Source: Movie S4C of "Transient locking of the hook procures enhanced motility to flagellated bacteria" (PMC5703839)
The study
The authors film fluorescently labelled flagellar filaments of bacteria swimming in soft agar and in a water-based liquid crystal, to see what filament and cell do when the flagellar motor changes its direction of rotation.

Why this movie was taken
It is one of the liquid-crystal recordings of Salmonella strain EM800, which makes a single flagellum. The medium is about 12 wt% disodium cromoglycate, chosen because bacteria swim along straight lines in it, which simplifies analysis. A cysteine in the filament protein FliC is labelled with an Alexa Fluor maleimide dye (546 or 488; shown green). Filament shape is used to infer rotation: normal (left-handed) means counterclockwise; curly or semi-coiled (right-handed) means clockwise. Single panel, 100x objective, 2 ms exposures at 30-40 frames per second; the printed clock runs from 0.00 to 7.73 s. A circular-arrow inset at lower left probably marks rotation direction, but this is not explained. No scale bar is visible.

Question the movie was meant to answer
How do the filament's shape and position and the cell's movement behave around changes in motor rotation direction?

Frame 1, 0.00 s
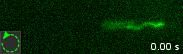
Salmonella EM800 swims with one flagellum: a rotary motor in the cell envelope, driven by ion flow across the membrane, turns a flexible hook and a helical filament of thousands of FliC subunits. From other work, counterclockwise rotation drives the left-handed normal filament, which pushes the cell ahead of it. The chemotaxis signal CheY-P switches the motor to clockwise, and the reversed torque can drive FliC subunits into a different packing, turning the filament right-handed, as curly or semi-coiled. With no other filaments to form a bundle, each motor switch should act directly on this one helix and on the cell's movement, and the liquid crystal largely confines that movement to a line.

At this moment the filament is extended along the cell's long axis rather than coiled around it. The labelled FliC forms a bright, gently wavy strand that trails off from a broader, dimmer haze, probably the cell body carrying some dye or autofluorescence. The open waves suggest the normal form and so counterclockwise rotation, and the inset arrow seems to agree. Without a scale bar, though, the helical pitch cannot be measured, and handedness is not resolved. If this reading holds, the cell should swim body first, filament behind; one frame cannot show whether it is moving.

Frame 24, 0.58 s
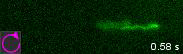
The cell has been swimming body first, its filament pushing from behind, and its motor has probably just switched. Until about 0.48 s the dim body led and the labelled FliC helix trailed, both advancing together by less than a body length. This supports the earlier reading of a normal filament turning counterclockwise. The waves lie differently along the strand from moment to moment, as expected of a turning helix, though the frames cannot give its direction. The slow advance probably reflects high viscous drag in the liquid crystal.

By 0.58 s the inset arrow has flipped, presumably marking clockwise rotation, which from other work follows CheY-P binding to the motor. The filament still trails, but its waves look flatter near the body and its far end is blurred into a compact, loop-like spot. This could be early repacking of FliC toward a right-handed form, or just one phase of rotation. The cell has not visibly reversed yet.

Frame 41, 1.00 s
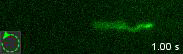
During the presumed clockwise episode, from 0.58 to about 0.97 s, the filament contracts while the cell keeps moving body first. Its free end draws in toward the body, mostly by 0.73 s, and pole-to-tip distance falls by roughly a tenth of a body length. The strand then looks shorter and flatter, with shallow waves. This supports partial repacking of FliC toward a right-handed form, probably curly, although the pitch is not resolved. A helix sliding back over the body could also shorten the visible strand, but it does not visibly wrap the cell.

The cell does not back up. Its leading pole hesitates for only about a tenth of a second around the switch, then advances by roughly a tenth of a body length, if anything faster than before. A right-handed helix turning clockwise pushes the same way as a left-handed one turning counterclockwise, so repacking could explain the missing reversal. A mixed filament, with opposing thrusts, could explain the brief hesitation.

By 1.00 s the inset has flipped back, suggesting counterclockwise rotation, and a deeper, more open wave has appeared behind the body. The normal form is probably returning, starting near the motor where torque enters.

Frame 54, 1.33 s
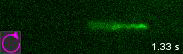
The motor has apparently switched to clockwise again, yet the cell keeps moving body first with its filament behind. The deep wave behind the body lasts only until about 1.05 s and is already shallow by 1.10 s, just before the inset flips at 1.15 s, so any return to the normal form was brief and probably partial. The FliC strand then stays narrow and nearly straight through 1.33 s, which makes a passing rotation phase less likely and favours repacking into a right-handed, probably curly, form.

Body and filament tip now advance together, mostly after 1.10 s, covering roughly an eighth of a body length. Forward motion during presumed clockwise rotation is what a right-handed helix would produce, and it repeats what the cell did late in the first clockwise episode. A brighter patch where the filament meets the body might be helix overlapping the rear pole, but overall length hardly changes and no wrapping is visible.

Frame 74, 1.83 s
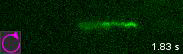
The cell now swims steadily body first while its motor presumably stays clockwise, the clearest run of this kind so far. Body and filament advance together by roughly a quarter of a body length in 0.5 s, about twice the speed of the opening counterclockwise run, with no stall or backing up, and the inset stays unchanged. The distance from leading pole to filament tip also holds nearly constant, so the motion is real propulsion rather than the filament shortening.

The labelled FliC strand stays narrow with shallow waves, and its far end tilts one way, then the other, then arches, as expected of a small-radius helix turning. This fits a repacked, right-handed, probably curly filament whose clockwise rotation still pushes, and in this medium pushes at least as well as the normal form. More uniform repacking than in the first clockwise episode could explain the steady thrust, but handedness remains unresolved.

The bright patch at the body's rear travels with the cell without spreading forward, which argues against progressive wrapping.

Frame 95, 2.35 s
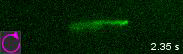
The cell keeps swimming body first while its motor presumably stays clockwise, with the inset unchanged, so this run has now lasted more than a second. Leading pole and filament tip advance together by about a quarter of a body length, at a fairly even pace and with no pause or reversal. The distance between them is nearly constant, which argues against further FliC repacking that shortens the filament, or the filament sliding back over the body. Steady thrust again fits a right-handed, probably curly, filament already in a stable form.

What changes is how body and filament line up. From about 2.00 s the body tilts slightly, and the strand runs off one flank of its rear half, narrow and almost straight by 2.35 s. This suggests that the flagellum emerges from the side of the body, as is common in *Salmonella*, with the flexible hook letting it trail behind. The earlier bright patch was probably the filament's base overlapping that flank. The tilt could also be part of a slow body wobble, as the body counter-rotates against the filament.

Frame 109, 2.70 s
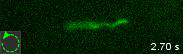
The motor has apparently switched back to counterclockwise, and the filament is probably returning to the left-handed normal form while the body still edges forward. The inset flips at 2.50 s. The nearly straight FliC strand then dips just behind the body by 2.58 s and more deeply by 2.65 s, while its far part stays bright and compact. By 2.70 s the bend lies farther back and the end section slants outward. This order suggests that repacking starts at the motor, where the reversed torque enters, and spreads toward the tip, though a turning helix could also shift the bend.

Across the interval the leading pole advances by roughly a seventh of a body length, slowing toward the end. The filament tip stays almost in place after the flip, so the cell lengthens by about a tenth of a body length and this advance is partly extension rather than swimming. That is roughly the converse of the contraction in the first clockwise episode, and fits a curly helix opening into the longer normal form. Some lengthening may precede the flip, but it is near the measurement limit. The body also realigns with the swimming axis, probably because the hook and filament base have reoriented.

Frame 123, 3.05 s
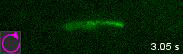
The motor has apparently switched to clockwise again, ending a counterclockwise episode of less than half a second, and the filament is probably repacking toward the right-handed, curly form. Before the switch, the labelled FliC strand carries several bends, most pronounced at 2.75 s, and still arches near its tip at 2.93 s, consistent with a partly or wholly normal helix turning. The inset flips at 2.95 s; the strand is then straight behind the body but still arched at its end, becomes narrow and almost straight by 3.00 s, and bows gently by 3.05 s.

The filament tip draws in by roughly a tenth of a body length, mostly after 2.88 s, while the leading pole makes little net progress. This repeats the contraction of the first clockwise episode. The slight backward shift of that dim pole at the end is too small to call reversal.

Between 2.70 s and the switch the cell nearly stalls, perhaps because mixed filament forms oppose each other. The strand again overlaps the body's rear flank, supporting a side-mounted flagellum over progressive wrapping.

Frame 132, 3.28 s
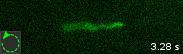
The motor has apparently switched back to counterclockwise after a clockwise episode of only about 0.2 s, and the filament is probably opening again toward the left-handed normal form. The FliC strand stays narrow, with shallow waves, until 3.12 s. As the inset flips at 3.15 s, the strand dips just behind the body, and by 3.20 s this is a deep, open wave. By 3.25 s the low stretch reaches toward the tip, and at 3.28 s several bends are visible. This repeats the order seen after 2.50 s, again favouring repacking from the motor outward, though rotation between frames could also shift bends.

The leading pole creeps forward by at most a tenth of a body length while the filament tip stays put. Slight lengthening fits an opening helix, but some precedes the flip, and brisk swimming has not resumed.

One caution: because filament shape is used to infer rotation, the inset may not be independent evidence for the motor switching.

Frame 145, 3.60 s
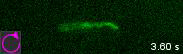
The cell resumes body-first swimming under presumed counterclockwise rotation, then its motor apparently switches to clockwise again at about 3.5 s. Before the switch, body and filament advance together by roughly a tenth of a body length, so the counterclockwise stall I described was temporary. The FliC strand keeps open bends and its tip swings from one side to the other between 3.28 and 3.45 s, as expected of a turning, probably normal, helix now pushing along more of its length.

After the inset flips, the filament tip keeps drawing forward while the leading pole makes little net progress, so the cell shortens slightly, as in earlier clockwise episodes. By 3.60 s the strand is nearly straight just behind the body but still arches near its tip. This fits right-handed repacking that starts at the motor and has not reached the end, though rotation phase could contribute. The body tilts again, with the strand along its flank, perhaps because the hook has reoriented. The cell shows no clear reversal.

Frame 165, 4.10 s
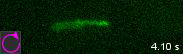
The cell resumes body-first swimming while its motor presumably stays clockwise, with the inset unchanged, and right-handed repacking has probably now reached the filament tip. The open bend near the tip is already shallower at 3.68 s and gone by 3.78 s. It does not return, so a passing rotation phase is less likely. The FliC strand then stays narrow, its bright end shifting only slightly, as expected of a small-radius, probably curly, helix turning.

Thrust follows that change. Until about 3.7 s the leading pole hardly moves while the filament tip still draws in, so the contraction continues until the tip bend is lost. After that, pole-to-tip length is constant and body and filament advance together at a steady pace close to that of the long clockwise run, the pole covering roughly a fifth of a body length by 4.10 s. This order, repacking first and joint swimming after, supports the idea that mixed filament forms cause the pauses.

The body stays tilted against the strand, consistent with a side-mounted flagellum, and no wrapping is visible.

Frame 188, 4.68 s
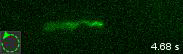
The cell keeps swimming body first while its motor presumably stays clockwise, then the motor apparently switches to counterclockwise as the inset flips at 4.68 s, ending an episode of about 1.2 s. Until 4.58 s, body and filament advance together by roughly a sixth of a body length. The FliC strand stays narrow with shallow waves and pole-to-tip length barely changes, as expected of a stable, probably curly, right-handed helix that still pushes.

By 4.68 s the strand arches just behind the body and its far part lies lower. The leading pole has moved slightly forward while the filament tip has shifted slightly back, so the cell is longer by nearly a tenth of a body length. This is small, and begins just before the flip, but repeats the lengthening seen after 2.50 s and fits a filament starting to open toward the left-handed normal form near the motor. The body also realigns with the swimming axis, probably as hook and filament base reorient.

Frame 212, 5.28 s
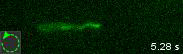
The filament probably finishes opening into the left-handed normal form, and the cell then resumes body-first swimming under presumed counterclockwise rotation; the inset stays unchanged. Until about 5.08 s the leading pole creeps forward by roughly a tenth of a body length while the filament tip stays almost in place, so the cell lengthens further. By 4.98 s the FliC strand bends clearly near its free end as well as behind the body, which suggests that the change has reached the tip. From 5.08 s, body and tip advance together by nearly a tenth of a body length and the lengthening stops.

Shape change first and joint swimming after mirrors the clockwise episode after 3.5 s, and fits mixed filament forms giving weak thrust in either direction of change. The bends keep shifting, ending as an open arch near the tip, as expected of a turning wide helix, though handedness remains unresolved. Throughout, the cell neither reverses nor wraps its filament around the body.

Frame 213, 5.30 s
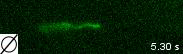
The motor's direction becomes uncertain just after the filament has regained its open, probably normal, form. The inset's rotation arrow gives way to a crossed circle, which may mean that no direction could be assigned, as when the filament is between forms, or that the motor has paused. In other work, flagellar motors sometimes pause briefly, often in connection with CheY-P and incomplete switching.

This single step of about 0.02 s shows no pause by itself. Leading pole and filament tip stay in place within the measurement limit, but steady swimming would also cover too little distance to see. The FliC strand keeps its gentle arch near the tip, slightly flatter than before, while the bright part overlapping the body's rear shifts across it. That could be the helix still turning, or the first change in the filament near its base. A stopped motor should leave the bends fixed and the cell in place; renewed repacking should change the strand, most likely starting near the body.

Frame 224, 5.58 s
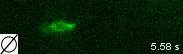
The filament collapses toward its base and probably coils around or beside the cell body, the largest shape change so far. The free end draws in by about two-thirds of a body length, fastest around 5.50 to 5.55 s, while the leading pole stays nearly in place, at most slipping back slightly. The FliC signal first thickens over the body's rear half, by about 5.40 s, while the end section is still a short wavy strand. By 5.52 s bright streaks lie across the body, and by 5.58 s they cover most of it except the dim leading pole.

From other work, clockwise torque can turn normal filaments semi-coiled, a right-handed form (PMC11853445), and a wide, short-pitched coil growing from the motor outward fits that. True wrapping is not resolved in projection; a coil beside the body, or some tilt out of focus, could contribute.

A stopped motor would hardly reel in the filament, so the crossed circle, still shown, more likely marks an unassigned direction than a pause. No forward swimming accompanies the collapse.

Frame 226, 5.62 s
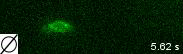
The filament finishes its collapse and now probably lies as a compact coil around or against the cell body. The last stretch of labelled FliC sticking out behind the body draws in by roughly a tenth of the cell's length, leaving a rounded rear end with one bright spot, perhaps overlapping turns or the filament tip. Faint slanted streaks cross the body, as the turns of a wide, short-pitched coil would. The dim leading pole still extends past the coil and has barely moved, so the cell has not swum.

This compact form fits the semi-coiled state better than curly, because the earlier curly-like filaments kept trailing behind. It implies clockwise torque, though the inset still assigns no direction. The turns are too blurred to show handedness, or whether they encircle the body. If the coil does wrap forward over the body and keeps turning clockwise, its thrust should point the opposite way, so the cell might now back up.

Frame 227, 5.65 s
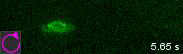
The motor now probably turns clockwise with the filament held as a coil around or beside the body. The inset's rotation arrow returns and appears to be drawn clockwise. This agrees with the clockwise torque I inferred from the compact, semi-coiled shape, though the annotation may itself have been read from that shape. It also supports treating the crossed circle as the transition, when no direction was assigned, rather than a motor pause.

The labelled FliC stays compact, with no strand trailing behind. Its bright streaks are rearranged: the spot at the rear has faded, and faint signal reaches further over the formerly dim leading pole, leaving a dimmer fringe at the rear. This could be the coil turning or its turns moving forward along the body, but one step of about 0.03 s cannot separate these. The body shows no clear displacement, so the expected backing up remains untested.

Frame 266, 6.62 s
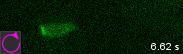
The coiled filament travels forward along the cell body under presumed clockwise rotation and gathers at the former leading pole, while the cell stalls. Between 5.65 and 5.98 s the labelled FliC condenses into a rounded loop over the body's front half, leaving the rear half narrow and dim. Its brightest part then moves on, from about 0.4 of a body length behind the leading pole at 5.65 s to a quarter at 6.00 s and about 0.15 at 6.60 s, ending as a bright band across that pole. From 6.30 s a dimmer labelled region broadens behind it, covering most of the body by 6.62 s.

This progress from rear to front is what a filament winding over the body would show: its base probably stays near the rear while its turns advance past the front. It strengthens the case for wrapping by a wide, semi-coiled helix, although a coil sliding beside the body, or body roll, could look similar.

A filament that now points the other way should push the cell rear pole first. In other bacteria, clockwise rotation of right-handed coiled filaments wrapped around the body reverses swimming (PMC7522084). Here the rear pole shifts back by only about a twentieth of a body length, near the measurement limit, so drag on the coil probably absorbs most of the motor's work.

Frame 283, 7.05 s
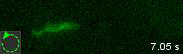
The filament now extends beyond the former leading pole, so it has changed ends, as the motor apparently switches from clockwise to counterclockwise at 6.80 s. The bright FliC band across that pole condenses into a spot by about 6.68 s, which moves out ahead of the body on a short, curved strand, fastest before 6.80 s. By 7.05 s the spot has faded into a slanting strand reaching about a fifth of a body length past the pole, and total labelled length has grown by about a quarter. The signal around the body narrows, as expected if wide turns are leaving it; a bright streak along the body probably marks filament running from its base near the rear.

The first emergence precedes the inset flip, so either the coil was already stretching under clockwise rotation or the annotation lags the motor. The spot could be the filament tip or a loop seen edge-on. Counterclockwise torque should favour the normal form, but no open helix is visible yet.

Meanwhile the former rear pole shifts backward by under a tenth of a body length, partly as the body tilts. With the filament pointing the old way forward, counterclockwise rotation of a normal helix should now drive the cell in reverse.

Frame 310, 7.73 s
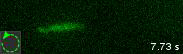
The cell has reversed: it now swims with its former rear pole leading and the filament trailing off the former front, under presumed counterclockwise rotation with the inset unchanged. Until about 7.5 s the leading pole hardly moves while the filament end draws in slightly. Both ends then shift together, opposite to the first five seconds, with the new leading pole gaining about a tenth of a body length by 7.73 s, at a speed close to that of the earlier clockwise runs.

The labelled FliC strand beyond the body is a straight taper at 7.40 s. By 7.50 s it carries a wave, which is shallower by 7.60 s and nearly gone by 7.73 s, as expected of a turning helix, probably normal but not resolved. It protrudes by only about a third of a body length because the rest probably lies along the body: a base near the new leading pole would leave the filament roughly as long as when it trailed behind. The narrower signal around the body suggests that the wide turns have opened.

A counterclockwise normal helix pushes from its tip toward its base, so moving the filament to the other end turns the same rotation into backing up. The distance is short, but for a cell in a narrow passage this would be a way out without turning the body.

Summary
Salmonella EM800 swims with a single rotary motor and one FliC helix, whose thrust depends on rotation direction, helix handedness and which way the filament points. Directions come from the inset, which may have been assigned from filament shape. The cell begins at 0.00 s with the filament trailing in open waves, probably the normal form turning counterclockwise. Presumed clockwise episodes follow at about 0.58–0.97, 1.15–2.50, 2.95–3.15 and 3.50–4.68 s. In them the strand shortens by about a tenth of a body length and becomes narrow and nearly straight, probably curly, and the cell swims on body first; in the long ones it moves at roughly 0.4 to 0.5 body lengths per second, about twice the opening counterclockwise run. Between them, open bends appear near the body and spread tipward, probably the normal form returning. From about 5.3 to 5.6 s the filament instead collapses into a compact, probably semi-coiled form, starting at the body's rear. The coil then moves forward along the body to the former leading pole by 6.6 s, while the cell nearly stalls. Near 6.7 to 6.8 s the filament extends beyond that pole, and by 7.73 s the cell is backing up, former rear pole first.

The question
The movie shows two outcomes of presumed clockwise rotation. In the first, the filament keeps trailing and changes shape, and the cell continues body first; the frames at 2.35 and 4.10 s show this best against the open waves at 0.00 s. A right-handed helix turning clockwise explains it, because both changes together preserve thrust direction. In the second, the filament coils at 5.58 s, advances over the body by 6.62 s, and points the opposite way by 7.05 s. The rear pole has shifted back by nearly a quarter of a body length between 5.65 and 7.73 s, mostly after the return to counterclockwise. So reversal comes from relocating the filament, and the later counterclockwise rotation drives the cell the other way. Handedness, rotation and true wrapping are not resolved, so the link to motor switching remains inferred.

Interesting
First, one cell probably reaches two clockwise outcomes: curly-like in earlier episodes and coiled after about 5.3 s. The collapse followed a filament that seemed fully normal, but so may have earlier switches, so torque, local drag or the starting form might decide. I am fairly sure of the two shapes, but not of the cause. Many switches could be compared while varying viscosity and motor torque.

Second, the leading pole often pauses while the filament changes length, and joint swimming follows, notably at 3.5–3.9 and 4.7–5.3 s. Opposing thrust from mixed helix forms is plausible, but length change alone also moves the two ends unequally; my confidence is moderate. Faster imaging that resolves pitch along the filament, with body tracking, could test it.

Third, wrapped filaments propel other bacteria, though slowly in Pseudomonas putida (PMC5711944), yet this wrapped cell barely moves for about a second and backs up only as the filament extends from its other end. I am sure of the coil's migration and of the final reversal, but the reversed path is short. Drag, weak coil thrust or slow rotation could cause the stall. Three-dimensional imaging with separate body and filament dyes, in liquid crystal and in ordinary buffer, could separate these.

